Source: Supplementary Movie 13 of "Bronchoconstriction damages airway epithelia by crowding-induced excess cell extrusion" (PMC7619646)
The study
The authors use living lung slices and live mice, immune-primed with house dust mite (HDM) or ovalbumin as asthma models, and test how airway narrowing affects the epithelium lining the airways. Methacholine (MCH) is used to make airway smooth muscle contract. Gadolinium (Gd3+) is used as an inhibitor of stretch-activated and TRP channels.

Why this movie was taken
It is the Gd3+ condition of a live mucus assay; companion movies show MCH without Gd3+. An ex vivo lung slice from a three-week HDM-primed mouse was loaded with wheat germ agglutinin-350 (WGA-350, 10 µg/ml; blue, labels mucus) and pretreated with Gd3+ for 10 min (10 µM in the matching figure). MCH (0.5 g/ml) was given at 00:00. Single panel: blue fluorescence over a greyscale transmitted-light image of an airway in cross-section. Printed clock in min:sec, 00:00 to 14:57; 40 frames, about 23 s apart if evenly spaced. WGA loading is uneven, so the assay is not very quantitative. The scale bar length is not stated for the movie.

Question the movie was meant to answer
In a slice pretreated with Gd3+, what happens to the WGA-labelled mucus and to the airway during 15 min of MCH?

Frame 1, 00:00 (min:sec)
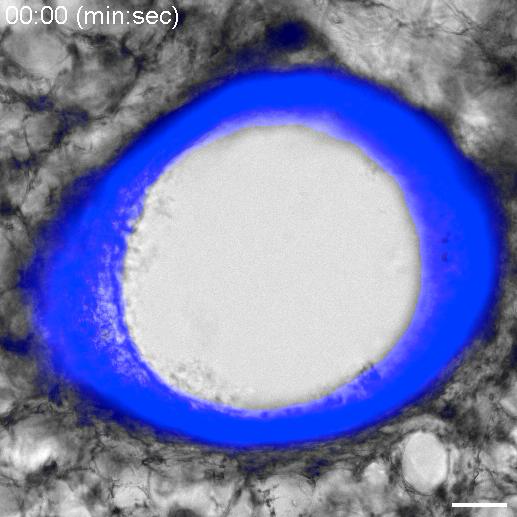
This is an airway in a living slice of allergen-primed mouse lung, cut across so that its open lumen is ringed by epithelium, then by smooth muscle and connective tissue, with alveolar lung attached around it. The epithelium normally mixes ciliated and secretory cells. In other work, repeated HDM exposure drives secretory cells to store more mucin, whose sialic acid and N-acetylglucosamine sugars bind WGA.

Methacholine activates muscarinic receptors on the muscle, chiefly M3, which raises calcium and drives actomyosin contraction. That narrows the lumen and folds and crowds the epithelium. The test is whether Gd3+, by blocking channels through which epithelial cells could sense the squeeze, stops mucus release. The test is only clean if the muscle still contracts. In mouse lung slices sustained contraction needs calcium entry, mainly store-operated (PMC10279852), and Gd3+ is not selective, so it might weaken the muscle too. Methacholine might also stimulate secretion directly.

At time zero the airway is relaxed: its lumen is wide, nearly round and clear. WGA marks a continuous, thick ring along the wall, a little patchier near the lumen on the thickest side. The fine granules lying on parts of the luminal surface carry no visible label, so they are more likely debris or cilia and cell tips seen obliquely than labelled mucus. The signal is saturated, and WGA also binds the cell-surface glycocalyx, so stored mucin cannot be separated from surface-bound label here.

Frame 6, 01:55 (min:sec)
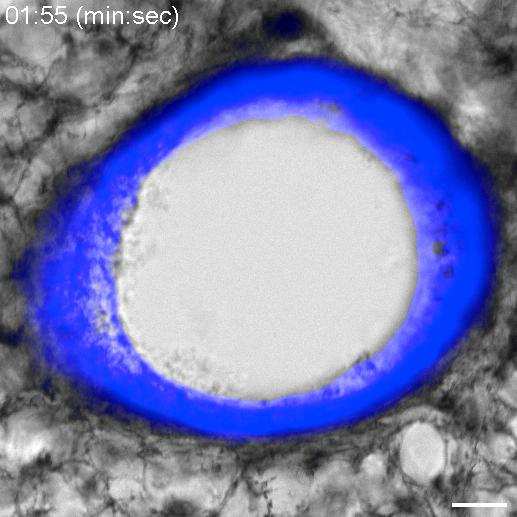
The airway smooth muscle has not yet shortened measurably after nearly two minutes of methacholine. The lumen keeps its area to within about 2% and its rounded outline, and the epithelium has not folded; the whole airway drifts along with the surrounding tissue. In a strain-mapped mouse lung slice, deformation at the lumen peaked about one minute after methacholine (PMC4989902), so this airway is responding late, because the drug is still reaching the muscle, or weakly. Gd3+ could contribute by limiting calcium entry.

WGA label falls fastest in this first interval, by about a seventh of the displayed signal. Small unlabelled spots emerge inside the wall, and a granular patch begins to clear beneath the surface on the thickest side. No label enters the lumen, but that alone does not rule out secretion: in the paper's methacholine-only companion movies the wall loses its label without labelled material gathering in the lumen. Here the faint label in the neighbouring alveolar tissue almost disappears over the same two minutes, which favours bleaching, washing out of loosely bound lectin or a focus shift for much of the early loss, with some secretion still possible.

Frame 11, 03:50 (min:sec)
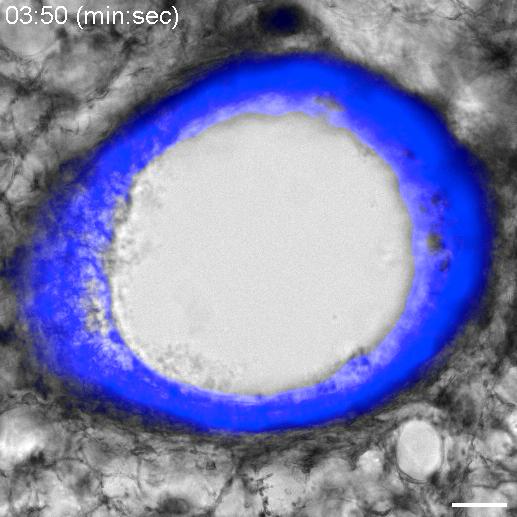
The airway is still not constricting nearly four minutes into methacholine: the lumen keeps its calibre while airway and lung drift together. The surrounding lung even spreads slightly away from the airway, by about 1%. A contracting airway would be expected to draw its attachments inward, as tracked in another mouse slice (PMC4989902), so this is no sign of muscle shortening; settling or slow relaxation of the slice could produce it. The luminal outline is becoming slightly more uneven, though far short of folding. The epithelium has therefore not been strongly squeezed, and little can yet be said about whether Gd3+ blocks a response to crowding.

WGA label keeps thinning, more slowly than at first. On the thickest side, a cluster of granular, unlabelled material now shows just beneath a thin labelled luminal rim, and on the opposite side a round unlabelled spot within the wall has become distinct. These may be cells or spaces that bind little lectin, uncovered as the overlying label fades, or secretory cells that have emptied. The lumen stays free of label. In-place fading fits bleaching, lectin washing off or a small focus change, but the unevenness leaves room for slow release of dispersing mucin.

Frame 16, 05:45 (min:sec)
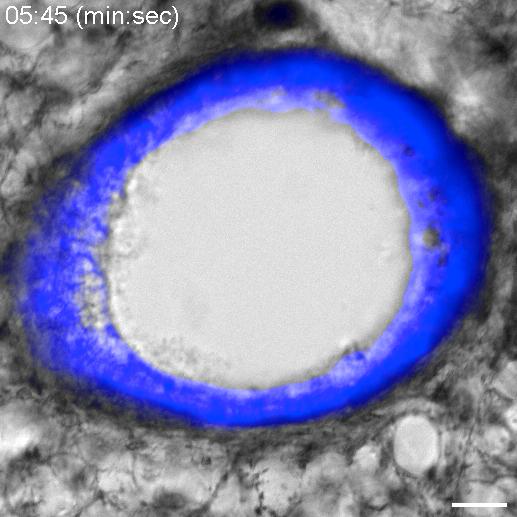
The airway smooth muscle still produces no measurable narrowing nearly six minutes into methacholine. The lumen keeps its width and height, and the lung around it goes on drifting and spreading slightly outward rather than being pulled toward the airway. The luminal outline has become a little more irregular but has not folded. The epithelium therefore remains largely unsqueezed, and the slice still cannot show whether Gd3+ protects cells from crowding. Inhibition of contraction by Gd3+ cannot be told apart from a weakly responsive muscle.

WGA label thins further along the luminal side. The granular unlabelled pocket beneath the surface on the thickest side has become a continuous elongated area, and the round spot opposite it looks larger, at least partly because the label over and around it is fading. A labelled mound on the epithelial surface, probably a bulging cell or adherent mucus, begins to stand out as a low dome and stays attached. Slow bleaching or lectin loss can explain much of this, but the local clearing could also be cells losing mucin that disperses unseen.

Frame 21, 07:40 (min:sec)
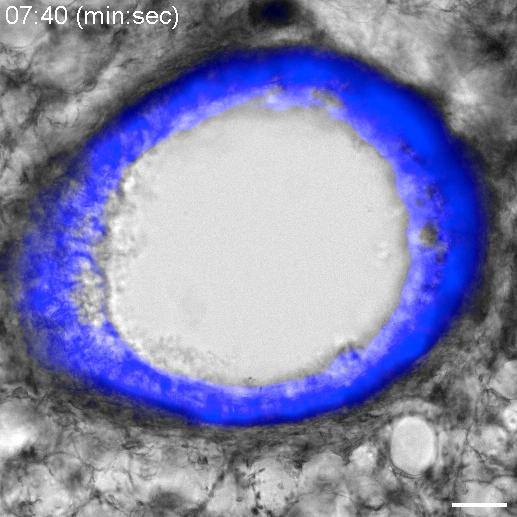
Halfway through the recording, the airway muscle still has not measurably narrowed the lumen: its area is within about 3% of the start. The drift is slowing, and the surrounding lung now lies about 2% further apart than at the start, the opposite of the inward pull expected from a contracting airway. A slow drug arrival explains this less well, since methacholine has had over seven minutes to reach the muscle. A weakly responsive airway, or muscle partly inhibited by Gd3+, becomes more likely, though this movie cannot separate them. No cells visibly leave the epithelium.

WGA label becomes patchier along the luminal side while the outer band stays intense; that band is saturated and could hide an equal decline. On the thickest side the granular pocket has lost nearly all its label and broadened, and its luminal cover is losing its labelled rim. The pocket could be one or more swollen or emptied cells, or a space within the epithelium. The labelled mound persists as an attached dome. No label enters the lumen, so there is no visible mass discharge, but mucin that disperses or carries little WGA would not be seen.

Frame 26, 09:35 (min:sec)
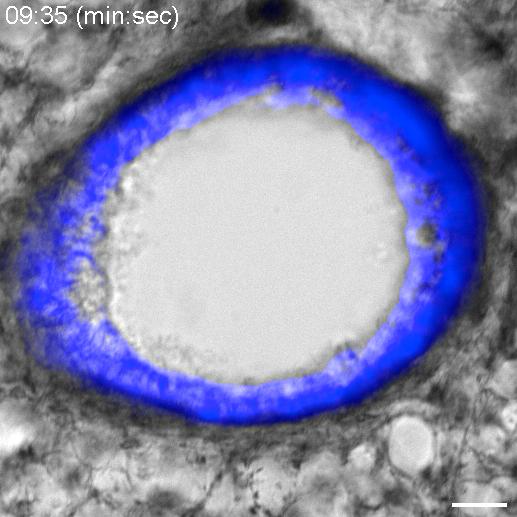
The airway muscle remains relaxed nearly ten minutes into methacholine, as the lumen keeps nearly its starting calibre and the drift has almost stopped. The epithelium has not folded or visibly lost cells, so any crowding signal that Gd3+ might block has probably been weak here. Its surface is not static, however: the luminal outline is becoming scalloped, and over the granular unlabelled pocket on the thickest side it now bows toward the lumen. With so little narrowing, local cell swelling or blebbing explains this better than buckling under muscle contraction, although movement through the focal plane could exaggerate it.

WGA label keeps declining slowly and without a sudden step. The loss now shows in the deeper wall too, where the outer band is more mottled along part of the circumference, as expected if it is coming out of saturation. This favours a general loss of signal, such as bleaching or lectin dissociation, for part of the decline. The attached mound pales and looks more sharply rounded. The lumen gains no label; slow secretion of mucin that disperses still cannot be excluded.

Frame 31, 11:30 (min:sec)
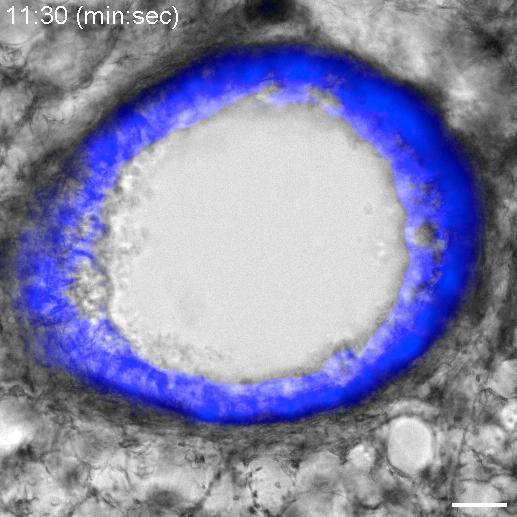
The airway stays open past eleven minutes of methacholine. Its muscle has not clearly narrowed the lumen, and no cell visibly leaves the epithelium. The luminal surface is no longer smooth: it is gently scalloped, and the granular unlabelled pocket on the thickest side now forms a dome under an unlabelled cover. These changes are local, so they look more like swelling or blebbing of individual cells or groups than folding of a squeezed epithelium. With so little mechanical squeeze, the retained epithelium cannot be credited specifically to Gd3+ blocking a crowding sensor. Gd3+ might instead have weakened contraction itself, or this airway may simply respond poorly.

WGA label becomes more streaked and mottled through the wall, including the deeper band, while the attached mound pales from its centre and becomes rounder without detaching. Fibres and airspace edges in the surrounding lung also look crisper, so a small focus change probably contributes to the added texture, alongside bleaching or lectin loss. The lumen gains no labelled material; secretion of mucin too dilute to see remains possible.

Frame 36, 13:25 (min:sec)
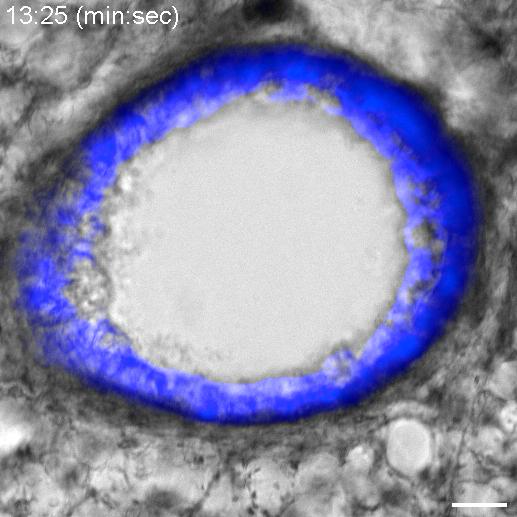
The airway muscle still holds the lumen open after more than thirteen minutes of methacholine. The calibre hardly changes over this interval, the surrounding lung has stopped moving, and no cell visibly leaves the epithelium. The round unlabelled pocket within the wall, perhaps a vacuole or a cell that binds little lectin, stays at the same depth and about the same size, so it is not being extruded. The larger granular pocket opposite keeps its domed cover and remains closed toward the lumen, so there is no sign that it bursts or discharges.

WGA label declines only slowly through 13:02. The extra dimming at 13:25 comes with a softer image, so it is more likely a focus dip than a burst of secretion. Unlabelled gaps around the round pocket join up slightly, and the attached mound now shows an unlabelled centre within a labelled rim, as a swollen cell might. A few faint, unlabelled specks in the lumen change between frames. They may be debris carried by fluid or beating cilia, but they are not labelled mucus. Bleaching or lectin loss remains likely for much of the fading, with dilute secretion still possible.

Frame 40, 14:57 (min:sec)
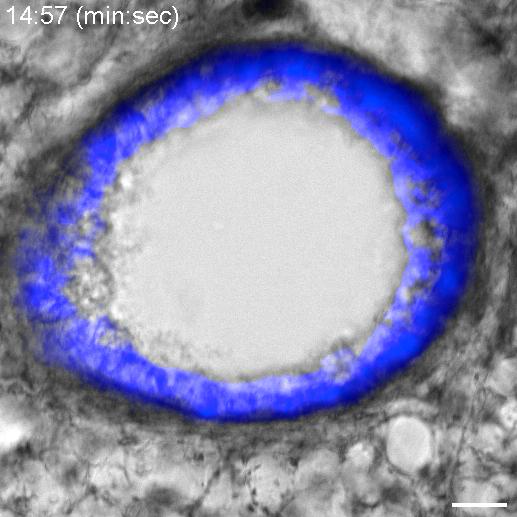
The airway ends fifteen minutes of methacholine still open. Over this last interval the lumen hardly changes; against the start, its clear area is only 2-7% smaller, depending on how the blurred edge is drawn, and a scalloped luminal surface accounts for at least some of that. The labelled mound and both unlabelled pockets remain in place, none having burst or detached. Tiny unlabelled specks appear in the lumen for single frames, as drifting debris would.

WGA label changes little now. It still covers about three quarters of its original area, with a little over half of the displayed signal, after a fade that was fastest at the beginning. No labelled material gathered in the lumen. In a methacholine-only companion movie of another HDM-primed airway, only about a tenth of the displayed label survived 15 min, while unlabelled globules collected in the lumen. Retention here is therefore clearly greater, although the two airways started with different labelling.

This outcome is compatible with Gd3+ blocking stretch-activated or TRP channels needed for secretion. However, the muscle hardly squeezed this epithelium, so Gd3+ may instead have limited contraction, or the airway may respond poorly. Separating these needs Gd3+-treated airways that do constrict.

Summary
This airway from an allergen-primed mouse should respond to methacholine through muscarinic receptors on its smooth muscle. In other slices the muscle shortens, narrows the lumen, and folds and crowds the mucin-storing epithelium. Gd3+ pretreatment tests whether stretch-activated or TRP channels link that stress to mucus release.

Here the airway stayed open. Its lumen kept its area to within about 3% through 07:40 and ended only 2-7% smaller, depending on how the edge is drawn. The airway and lung drifted together, mostly before 07:40, and the surrounding lung spread about 3% outward instead of being drawn in. No cells visibly left the epithelium and it did not fold, but its luminal surface changed gradually from smooth to scalloped.

WGA label began as a nearly continuous, saturated ring. It faded fastest in the first two minutes, when label in the neighbouring lung also nearly vanished, then ever more slowly and without a lasting step. About three quarters of the labelled area and a little over half of the displayed signal remained. The loss was uneven: granular, unlabelled pockets opened beneath the luminal surface, and by about 09:35 the deeper wall was mottling. No labelled material entered the lumen.

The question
In this Gd3+-treated slice, a labelled ring persisted through 15 min of methacholine, and the airway stayed open. The movie answers the descriptive question partly. Comparing 00:00, 07:40 and 14:57 shows the near-constant lumen and the patchy label loss. Bleaching, lectin loss and focus probably contribute, but slow secretion cannot be excluded, because the signal starts saturated and loading is uneven.

An empty lumen is weak evidence against secretion. In the methacholine-only companion movies the wall lost its label without labelled material gathering in the lumen, while unlabelled globules collected there. The stronger contrast is in the wall: in the wide-view companion (Movie 12) only about a tenth of the displayed label remained at 15 min. That fits better retention with Gd3+, with the caution that this is one airway of each kind, differing in initial label and size.

The movie does not show how Gd3+ acts. Without clear constriction the epithelium was barely challenged. Gd3+ may block a crowding sensor, it may have limited contraction, or this airway may respond poorly.

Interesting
1. A granular unlabelled pocket on the thickest side of the wall emerges from about 01:55, broadens, and bows its luminal cover into a dome by about 09:35-11:30 without bursting; the attached mound also rounds up and pales from its centre. They could be swollen or emptied secretory cells, vacuoles, or fluid within the epithelium. The shape change is fairly certain, though fading label exaggerates the growth; identity is not. Unsaturated confocal stacks with a membrane dye, then MUC5AC, MUC5B and ciliated-cell staining, would distinguish these.

2. The luminal border roughens progressively from about 03:50, with almost no narrowing. The gradual course makes a single focus slip unlikely, so apical swelling or blebbing is plausible, but a slow move through the focal plane remains possible. Z-stacks with a membrane dye and viability stain, with and without Gd3+ and methacholine, would test it.

3. The lung around the airway spreads outward, whereas in a constricting mouse slice tissue displacements pointed toward the lumen (PMC4989902). The methacholine-only companion also spreads by 1-3%, so this is probably the slice settling or relaxing and not a Gd3+ effect. Wide-field displacement mapping, with vehicle and muscarinic-antagonist controls, would separate slice settling from muscle contraction and show whether muscle elsewhere responds despite Gd3+.

